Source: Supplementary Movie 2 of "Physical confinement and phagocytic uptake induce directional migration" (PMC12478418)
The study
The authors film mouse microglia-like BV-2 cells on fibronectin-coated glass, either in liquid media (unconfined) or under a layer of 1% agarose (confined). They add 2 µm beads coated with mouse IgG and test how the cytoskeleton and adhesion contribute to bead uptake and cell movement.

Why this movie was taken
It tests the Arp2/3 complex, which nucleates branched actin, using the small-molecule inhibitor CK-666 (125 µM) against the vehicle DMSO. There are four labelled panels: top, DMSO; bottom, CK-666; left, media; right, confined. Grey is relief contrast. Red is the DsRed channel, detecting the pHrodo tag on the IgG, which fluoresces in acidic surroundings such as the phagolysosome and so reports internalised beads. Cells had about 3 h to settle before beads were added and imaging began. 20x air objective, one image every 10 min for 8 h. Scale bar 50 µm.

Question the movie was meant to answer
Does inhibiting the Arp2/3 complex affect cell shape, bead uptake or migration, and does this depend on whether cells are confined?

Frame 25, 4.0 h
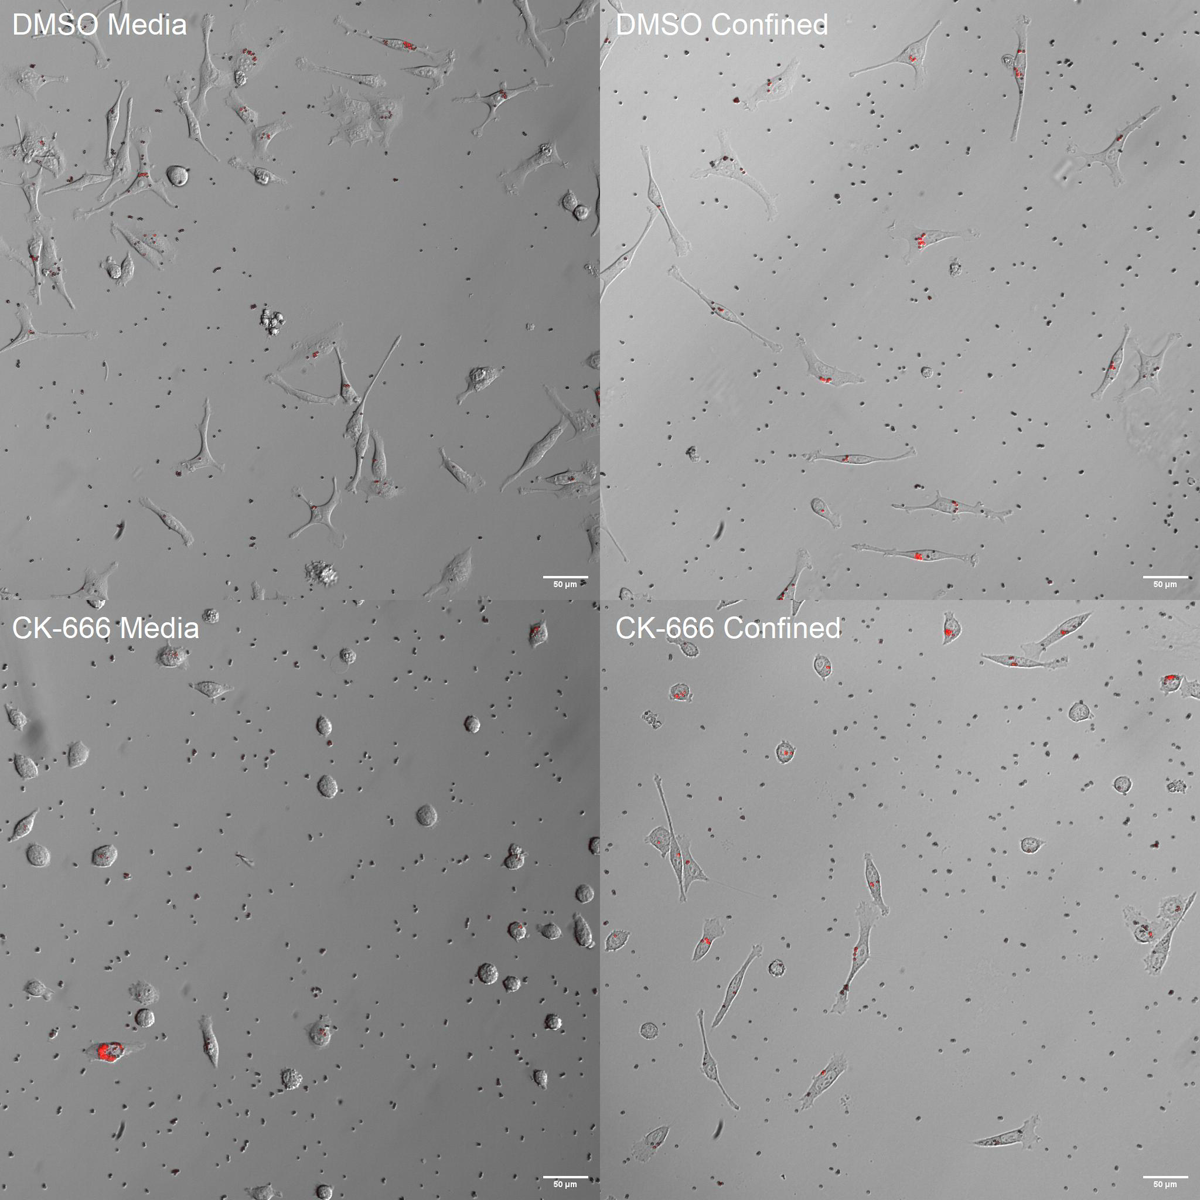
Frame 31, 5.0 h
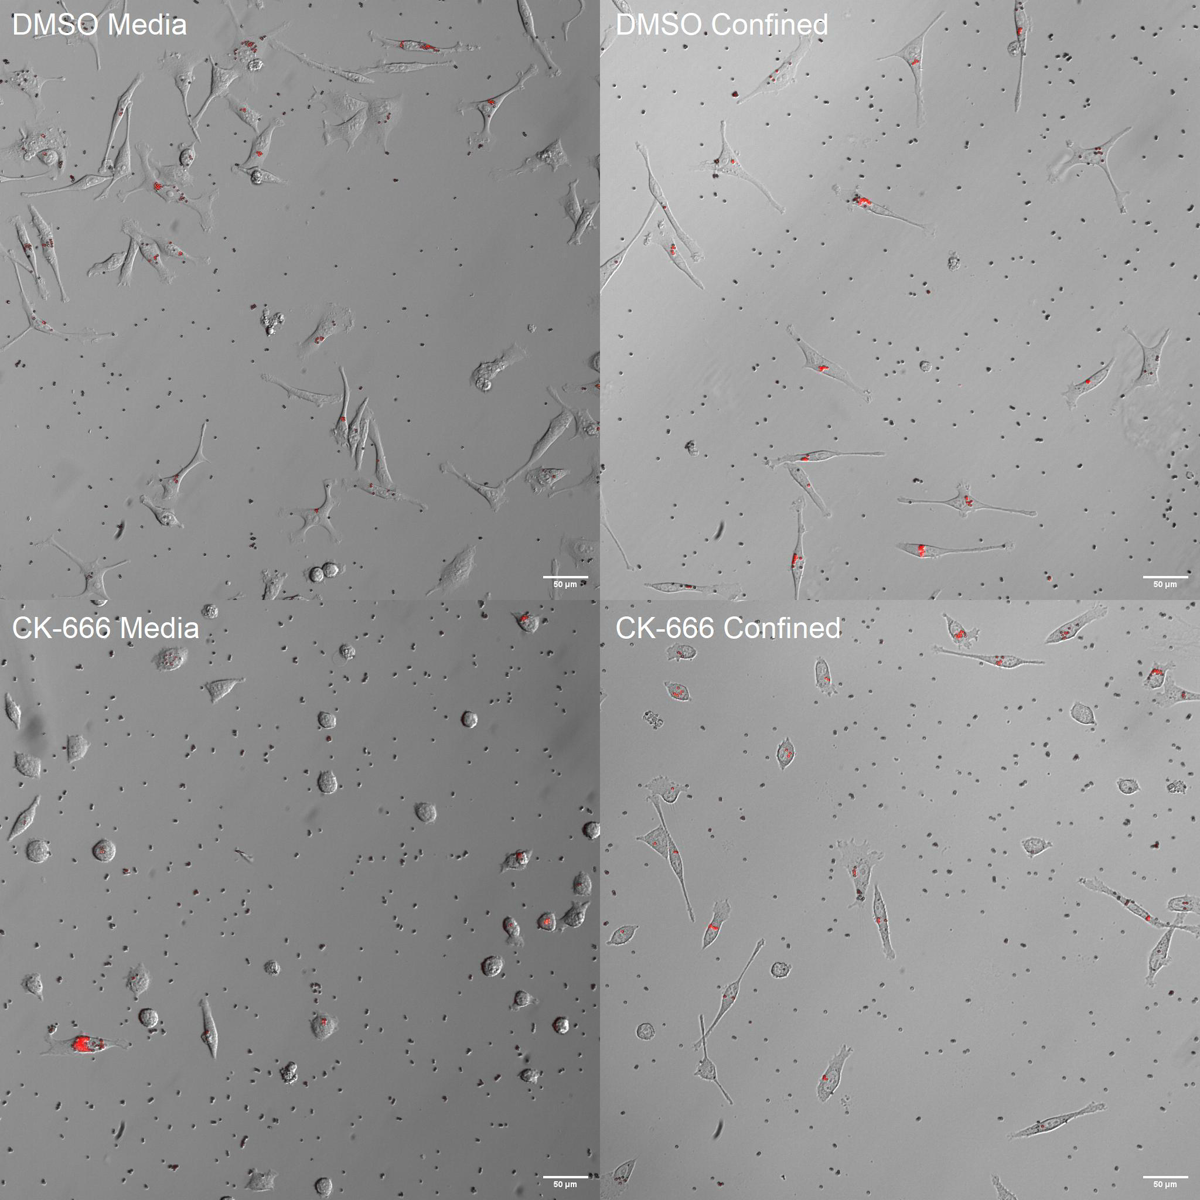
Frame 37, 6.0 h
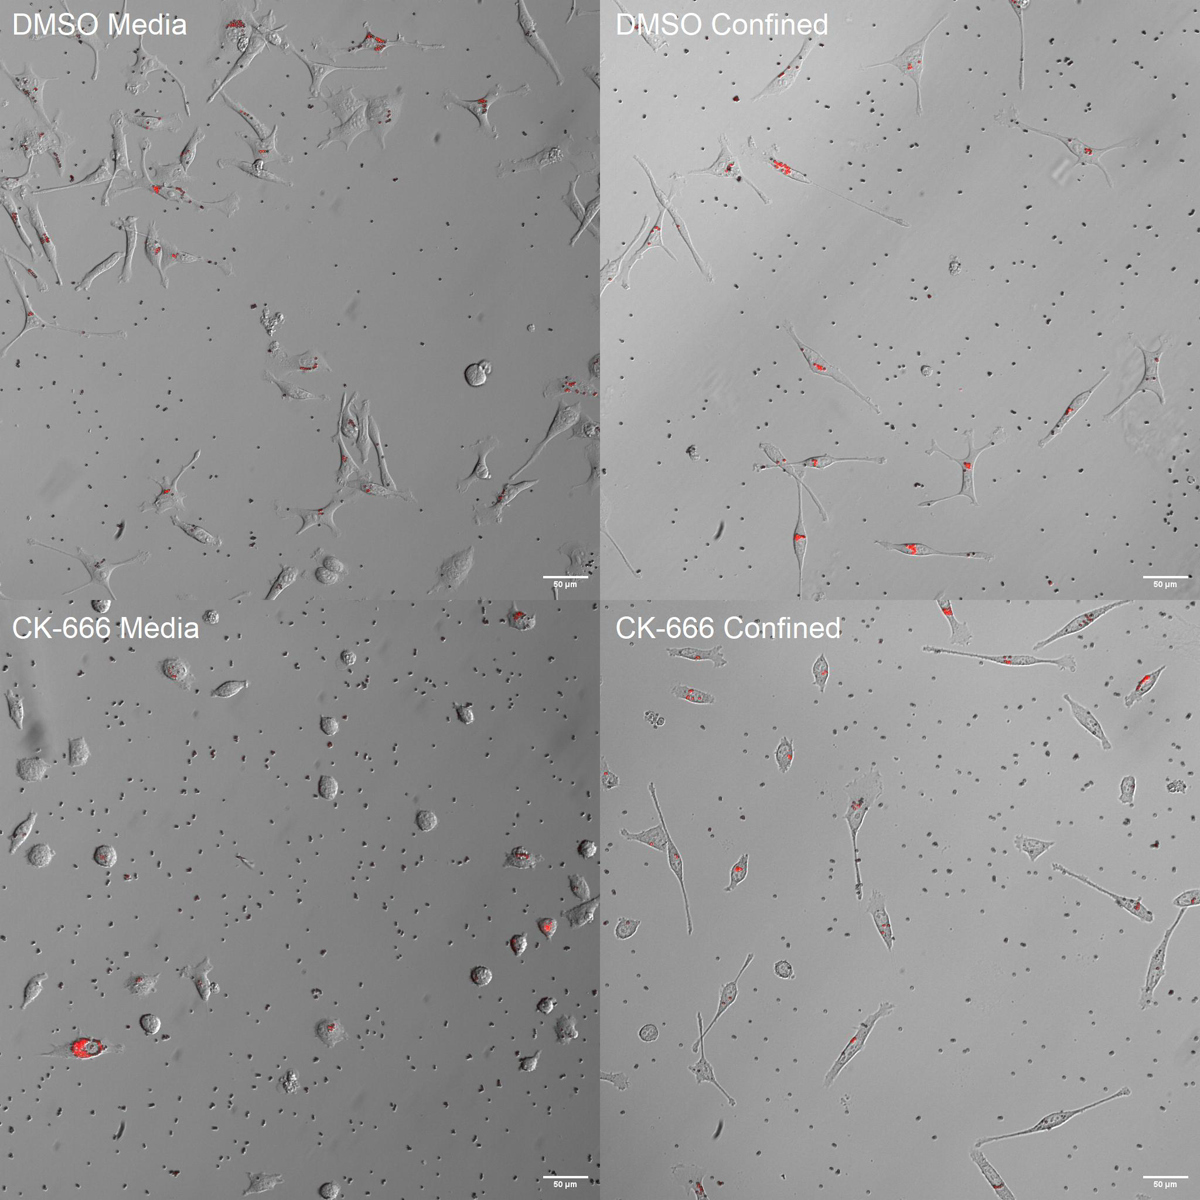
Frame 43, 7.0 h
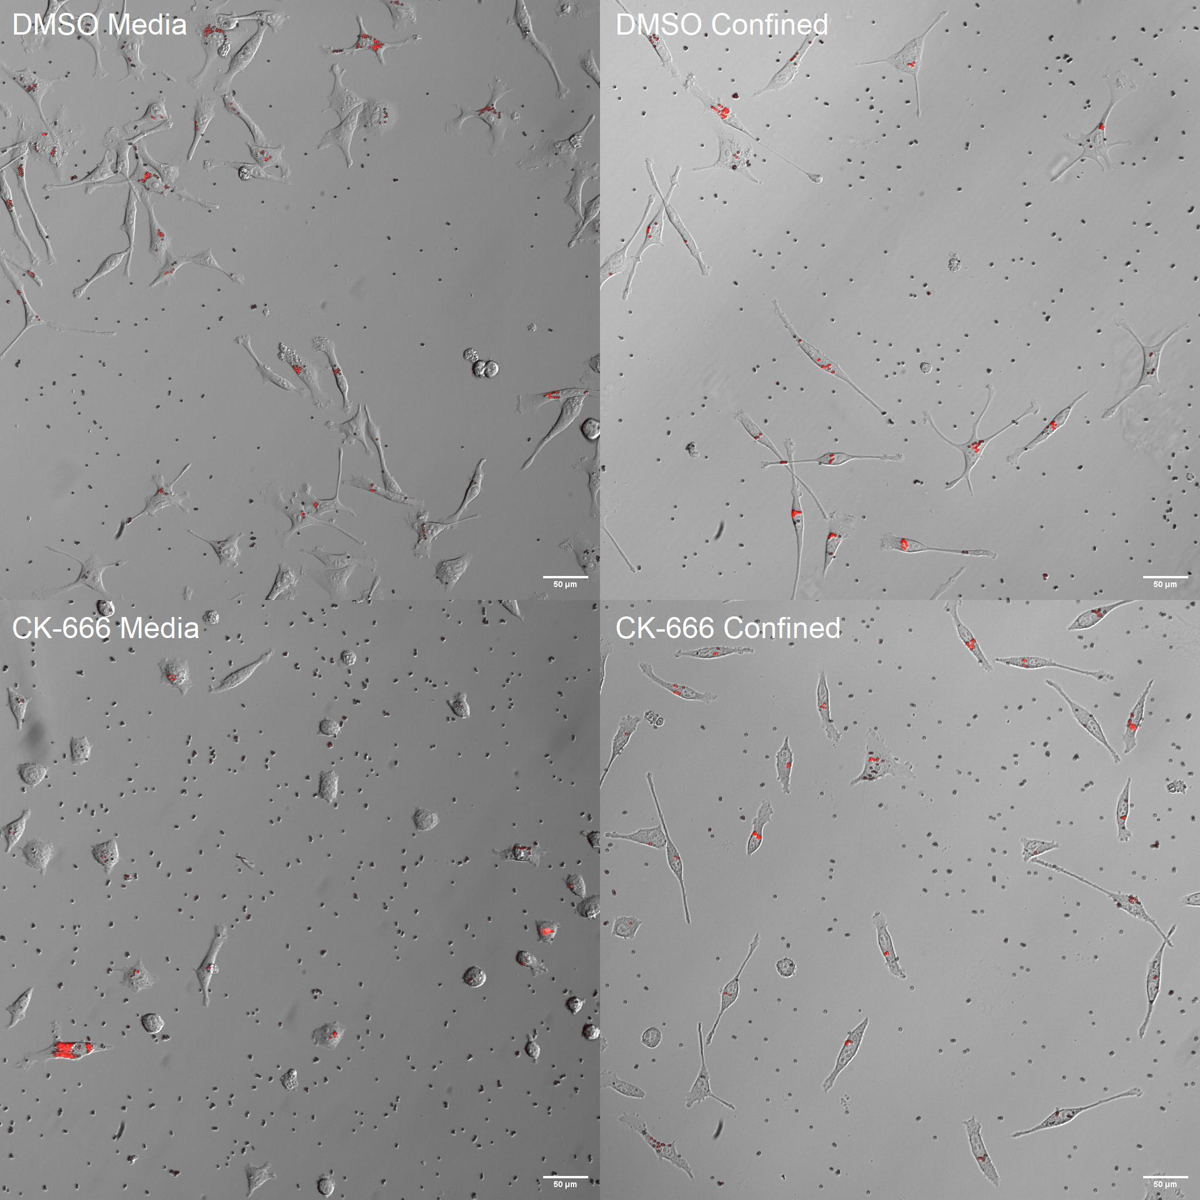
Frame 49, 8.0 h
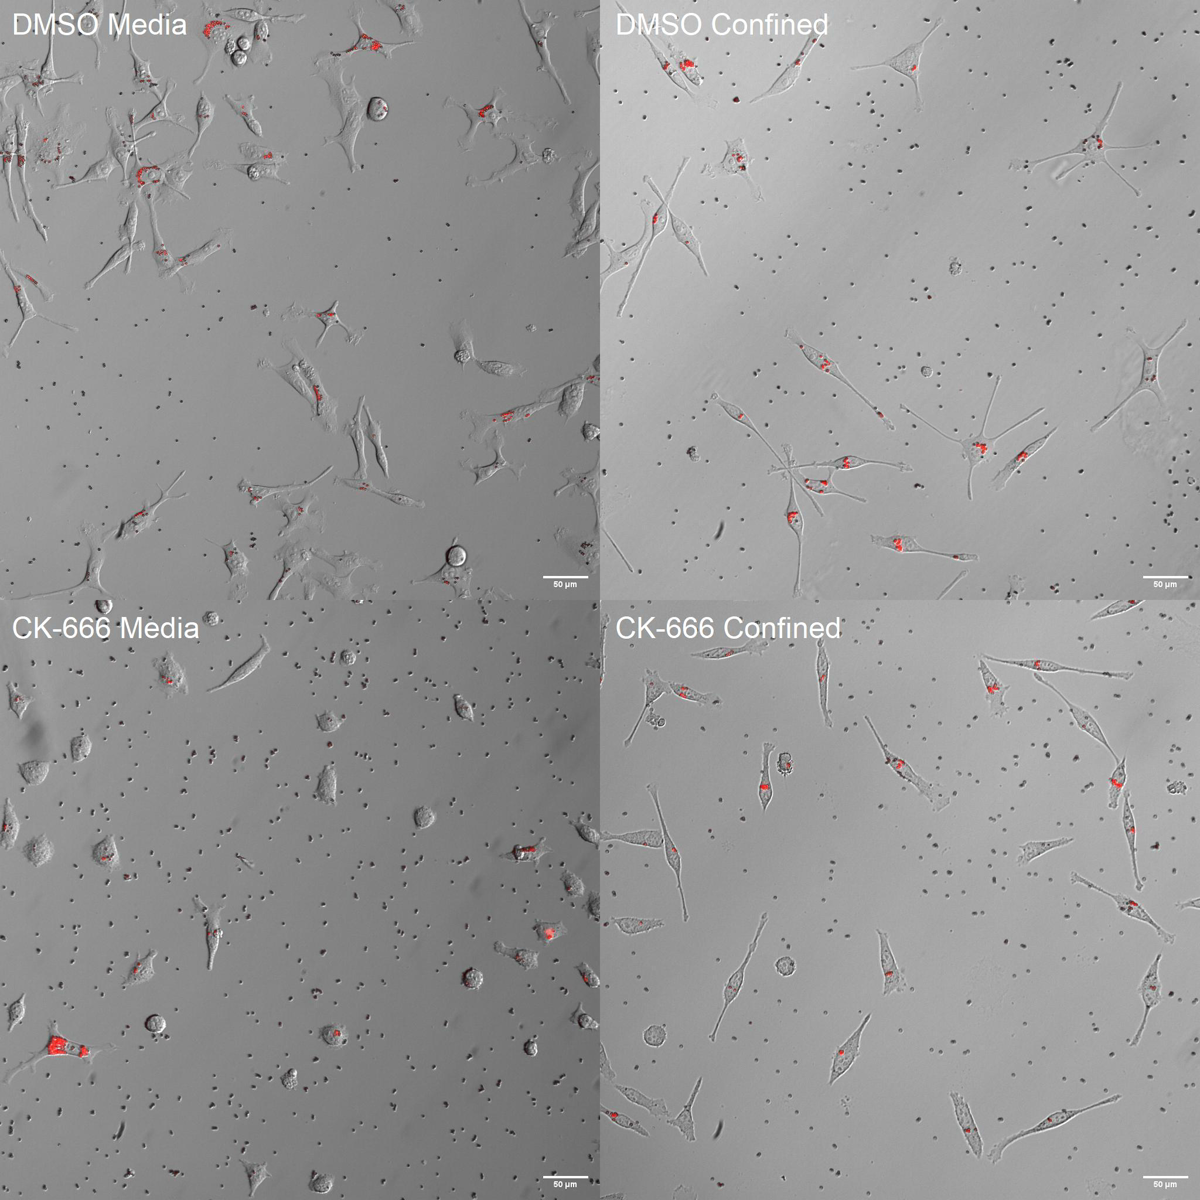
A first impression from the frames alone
A bead-loaded cell appears to pick up a dead-cell cluster (probable efferocytosis). Seen: the lobed cluster that formed at about 1.3 h stays in place for hours. Between about 5.8 and 6.3 h, a spread cell already holding pHrodo cargo moves to it, and at 6.2 h the lobes form a line continuous with that cell. From 6.3 h the cluster is gone from its site and the cell body looks lumpy as it moves off (6.5-7.5 h). Established: phagocytes use different receptors for apoptotic cells and for IgG targets. Inference: a cell that had eaten IgG beads also removed a much larger corpse in about 20-30 min, so bead loading did not stop it eating. The notes followed the cluster but missed its disappearance. The tag is on the beads' IgG, so the corpse's own acidification would not show, and the pHrodo assay misses this competing meal.

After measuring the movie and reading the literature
Microglia-like cells tow dead-cell remains, often unswallowed
A bead-filled microglia-like cell pulled most of a dead cell off its spot and towed it away, but swallowing was not shown: in the two carrier cells that happened to round up for division, the dead-cell remains were plainly on the outside.

What is missing comes first: nothing in this film can show whether the corpse was enclosed. There is no z-stack, membrane marker or corpse dye, and the eater, a single cell, never rounds up.

The event itself is real. In DMSO media a cell that had started to divide blebs apart and leaves a fixed lobed cluster. A neighbour already carrying red beads reaches it at 6.0 h, and by 6.2 h the lobes form a line into that cell. Texture at the site falls from about 700 to 146 px by frame 44, and the bright lobes travel about 71 um with the cell. The corpse did not float off. Removal took about an hour, not 20-30 min, and one lobe stayed behind.

Enclosure is doubtful. In frames 39-42 the lobes lie as a strand within the cell outline, and their highlights dip at frame 44, which would fit at least partial uptake. Later they bulge from the rear, stay refractile, and by 7.7-8.0 h one lobe lies over a second cell.

Other carriers put this in context. I followed six, picked by eye: five in movie 2 and one in movie 5. In four of six the corpse was plainly outside at some time; the focal cell and one other are undetermined. Two carriers rounded for division, and in both the corpse lay outside; in one, red beads were within the rounded outline. Neither of those two had red beads when it acquired its corpse, so they show that carried corpses can be external, not what bead-loaded cells do. Of three pick-ups filmed from contact, two were by bead-loaded cells: the focal one and one under agarose, whose corpse rode as an outside bulge. No corpse was seen to be digested in any of the six. Texture fell in one carried body and held in three.

So bead load did not stop two cells from capturing a corpse. That it did not stop eating is not shown. That bead-bound pHrodo cannot report an unlabelled corpse follows from the assay. Receptor, apoptotic identity and drug effect are untested; some corpses were never collected.

The source paper does not mention corpses in text or in the figures that show this experiment, including Supplementary Figure 2. Tethering as a separate step and splitting of corpses between glia are in print. What is left is a small descriptive case: BV-2 cells towing corpses on the outside, in two cells through division.

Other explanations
1) Completed efferocytosis of the whole towed mass, as first proposed: about 15%. For: strand in the cell footprint, frames 39-42. Against: protruding lobes, lobe passed to or shared with a neighbour, no digestion in 2 h.
2) Partial engulfment, some lobes in and some out (part of the 75%, about 35% by itself): cannot be separated from surface towing here.
3) Nonspecific sticking instead of receptor-mediated tethering, as mechanism of the towing: about 25%; no receptor block or annexin V.
4) Corpse floated off or was passively pushed: under 3%; followed frame by frame with the cell.
5) Lumps are the cell's own vacuoles, or the eater is dying: under 5%; intact nucleus and ruffling front to frame 49.
6) Splice or display artefact: under 1%; motion is continuous.

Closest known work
Nearest opened: PMC10820749 (matching passages): zebrafish Müller glia and microglia contact dying cells, split cargo, wrestle for targets and pass them to neighbours. Same: a corpse split between two cells. Differs: in vivo, labelled neurons, different glia; here unlabelled BV-2 cells handling their own dead in culture with IgG beads present. PMC4669715 (passages): Tim-4 and CD14 treated as tethering receptors that secure apoptotic cells; an artificial tether raised binding and ingestion but not bead uptake. Same: binding as a step distinct from engulfment, and distinct from bead uptake. Differs: receptor engineering, no towing through migration or division in the passages read. Abstract only: PMC3728300 (CD14 tethering), PMC7841155 (macrophages engulf both bacteria and apoptotic cells), PMC9674339 (zebrafish microglia engulf one neuron at a time), PMC5458330 (BV-2 eat stressed PC12 cells). PMC7262594 was searched and gave no towing passage. Left as new: only the descriptive case of BV-2 cells towing corpses on the outside, in 2 cells through division.

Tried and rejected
Red rise at pick-up: not separable from bead bunching and the panel-wide rise. Candidates in movie 3 and movie 6 proved to be dividing live cells. Automatic texture tracking of the focal corpse jumped to beads; replaced by a red-masked track, weak at frame 44. CK-666: one clear corpse in CK-666 media was not collected in frames 27-49, with a bead-bearing neighbour that never reached it; CK-666 confined was viewed at four time points only; no drug effect can be claimed. Cytochalasin D media and its DMSO control at four time points gave no clear carriage. Several corpses under agarose stayed uncollected at the four time points viewed, which speaks against capture being general. No clearance rate was computed.

